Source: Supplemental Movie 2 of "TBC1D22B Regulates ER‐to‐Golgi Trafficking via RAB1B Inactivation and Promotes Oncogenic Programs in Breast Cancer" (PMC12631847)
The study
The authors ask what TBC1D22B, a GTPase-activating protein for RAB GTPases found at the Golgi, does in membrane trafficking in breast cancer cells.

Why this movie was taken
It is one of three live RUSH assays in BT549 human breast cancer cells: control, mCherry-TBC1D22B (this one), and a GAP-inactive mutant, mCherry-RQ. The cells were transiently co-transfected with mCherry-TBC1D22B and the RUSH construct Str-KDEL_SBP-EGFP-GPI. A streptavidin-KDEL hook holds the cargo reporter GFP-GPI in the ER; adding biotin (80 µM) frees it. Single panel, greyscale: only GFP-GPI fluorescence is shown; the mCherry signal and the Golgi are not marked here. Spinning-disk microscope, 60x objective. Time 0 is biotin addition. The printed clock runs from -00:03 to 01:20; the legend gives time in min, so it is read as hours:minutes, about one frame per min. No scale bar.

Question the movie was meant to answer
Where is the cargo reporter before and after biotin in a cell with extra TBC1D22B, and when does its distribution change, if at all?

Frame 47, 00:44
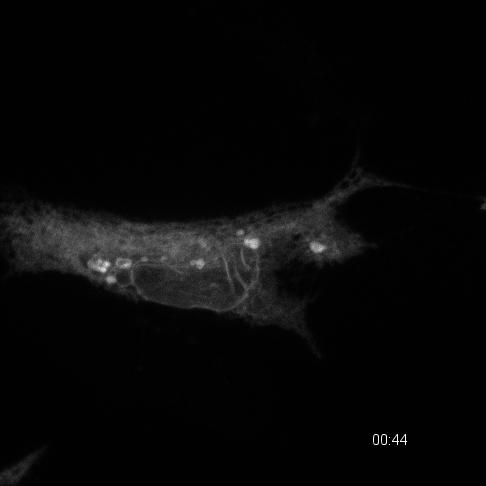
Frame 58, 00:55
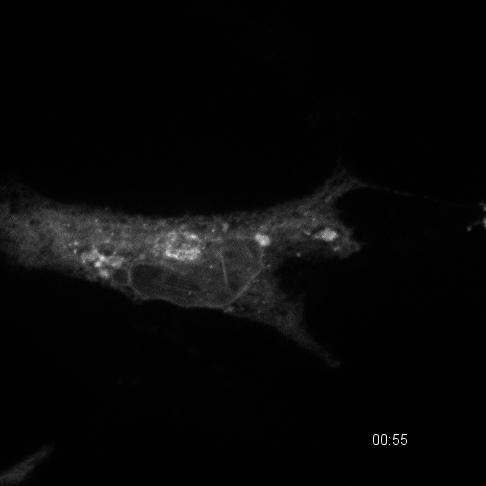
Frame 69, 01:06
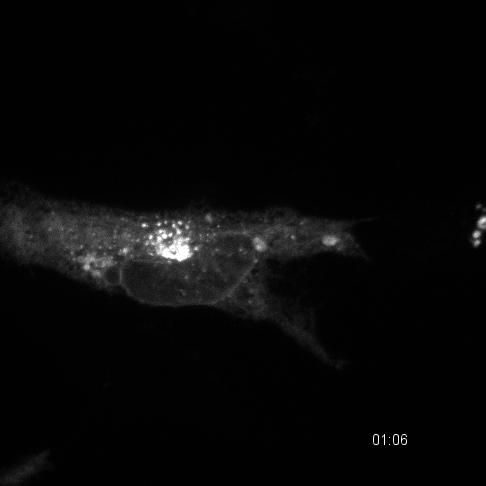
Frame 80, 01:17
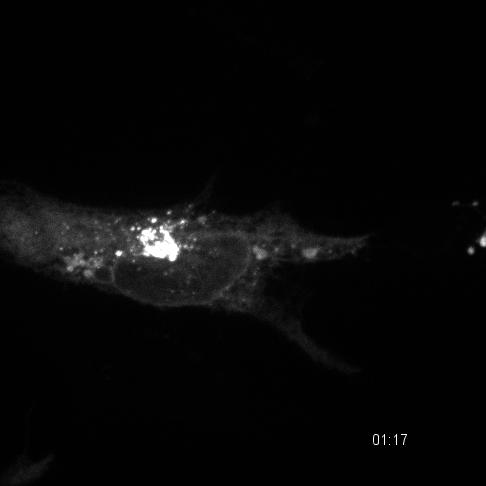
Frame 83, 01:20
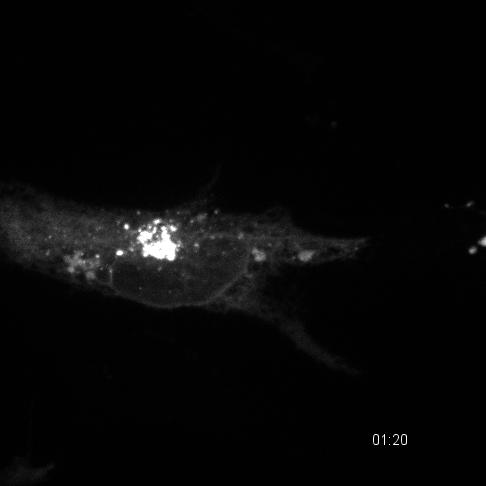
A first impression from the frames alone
A neighbouring cell seems to light up bright puncta within minutes of the main cell's late export. Seen: the visible part of the neighbour holds a solid bright clump at about 9 to 26 min, then little signal. From about 54 to 61 min, as the main cell's presumed Golgi fills (52 to 55 min), it shows a growing cluster of rounded bright puncta that persists to the end. Inference: if this is released cargo, two cells in one field started export nearly together after an unusually long wait. In the companion control field two cells differed by about 17 min. Near-synchrony here would point to a cause shared across the field, such as slow biotin arrival, temperature or dose, rather than only TBC1D22B level in one cell. That would weaken the simplest reading of the delay. The old clump may instead have broken up or moved back into view, and this cell's mCherry level is unknown.

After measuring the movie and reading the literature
Neighbour's late bright beads are not shown export
In one movie, bright beads appear at the edge of one neighbouring cell within minutes of the main cell's cargo reaching its presumed Golgi, but that edge was already bright earlier and the neighbour's interior is never in view, so the movie cannot show that the two cells began secretion together.

What is missing comes first. The neighbour's ER, nucleus and Golgi are never in view, and Figure S2, with its mCherry signal, could not be displayed. Whether this one cell began export cannot be settled here.

The late beads are real. The neighbour's edge rises above baseline at about 56-59 min, the main cell's juxtanuclear signal at 52 min. By a matched rule their half-rises fall at frames 62 and 63, although saturation blurs the main cell's. Main-cell sharpness and other edge beads do not step then, so focus or display does not explain it.

Yet this edge was bright before. It peaks at 114-120 before biotin. A clump in view at 8-22 min is larger above threshold than anything later, 155 against 112 pixels, although the outermost 8 px are brighter late. It then withdraws almost out of view, which accounts for much of the quiet interval. A thread with a dim tip bead is present from 49 min, before the main cell's rise. That single bead brightens about six-fold in one minute, and later the group splits and moves. My preferred reading, about 0.55, is that already bright material came into view along thin extensions. This is inferred. Three results go against it: the matched timing, brighter contents at equal reach, and a gap in following the pre-biotin object. I also withdraw one argument: abruptness does not rule out cargo arrival, since the control and RQ Golgis fill in 4-7 frames. Near-simultaneous export stays at about 0.27.

Synchrony did not repeat: 0 of 1 testable field. The control's two cells start about 17 min apart, the one with less GFP first. RQ has one evaluable cell.

The source paper reports the delay after 50 min but, in the passages read, not the neighbour. Its claim rests mainly on counts of fixed cells at 20 min in four experiments, so this corner of one movie could weaken it little. The general caution is already published: without TBC1D22B, RUSH cells can start 10-70 min after biotin, and slow biotin uptake or high cargo expression is linked to lateness. Those papers describe spread between cells, not synchrony.

Verdict: the beads are confirmed, their novelty in time is only partly so, and joint export or a shared cause is untested. An uncropped field with mCherry would decide it.

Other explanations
(A) Neighbour started export nearly together with the main cell: about 0.27. FOR: matched half-rise (frames 62 and 63), Golgi-like rise speed, brighter contents at equal reach. AGAINST: comparable brightness earlier; no ER decline, nucleus or Golgi visible; beads sit on threads at a cell edge, not a juxtanuclear site. Even if true, a shared cause is a further untested step: both cells may carry TBC1D22B, or the match may be chance.
(B) Neighbour exported early (clump at 6-22 min a filled Golgi; late beads post-Golgi): about 0.12. FOR: compact saturated clump at control-like time. AGAINST: bright edge before biotin; the main cell has blobs up to 248 before biotin, so brightness alone is not a Golgi.
(C) Focus, display or repeated-frame artefact for the late step: about 0.03. AGAINST: unchanged internal references, no repeats. Remaining 0.03: other.
Field-wide slow biotin or temperature: neither supported nor excluded. Control, n = 2: the cell with less total GFP (0.72M against 1.37M) went first, as hook load would predict. The main cell has similar displayed GFP (1.38M) to the control's later cell but started at 52 min; RQ has 1.14M and 24-25 min. That speaks mildly for more than load, but display scaling may differ between movies.

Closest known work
Nearest opened: PMC12708715: at 40 uM biotin, SBP-EGFP-GPI in HeLa starts reaching the Golgi in different cells of a field from 10 to 70 min; the authors blame poor biotin uptake; also uneven in MDCK and HEK293T. PMC11811055 (opened): streptavidin-KDEL hook, 100 uM biotin, only 53% of HeLa cells peak within 20 min; high expressers tend to be later. Same: hook type, late onset without TBC1D22B; GPI cargo in the first, VSVG in the second. Differs: cell lines, no TBC1D22B, and they report spread rather than synchrony. Left as new: only a possible two-cell match in one field, unproven. PMC9950420 and PMC5674152 (retraction-fibre swellings) seen as search listings only, not opened. PMC12631847 (source) opened.

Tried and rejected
Rejected after testing: my argument that an abrupt rise is unlike Golgi filling; three comparison Golgis rise nearly as fast. Rejected: a whole-field focus dip at frames 4-7; main-body sharpness was steady. Uninformative: whole-cell puncta count (texture noise); first contact sheets mis-cropped; lower-left cell too dim to time (maximum 49); strand faded before the beads appeared, no timing mark. The onset rule worked on known cases (control 13 and 31, RQ 27).

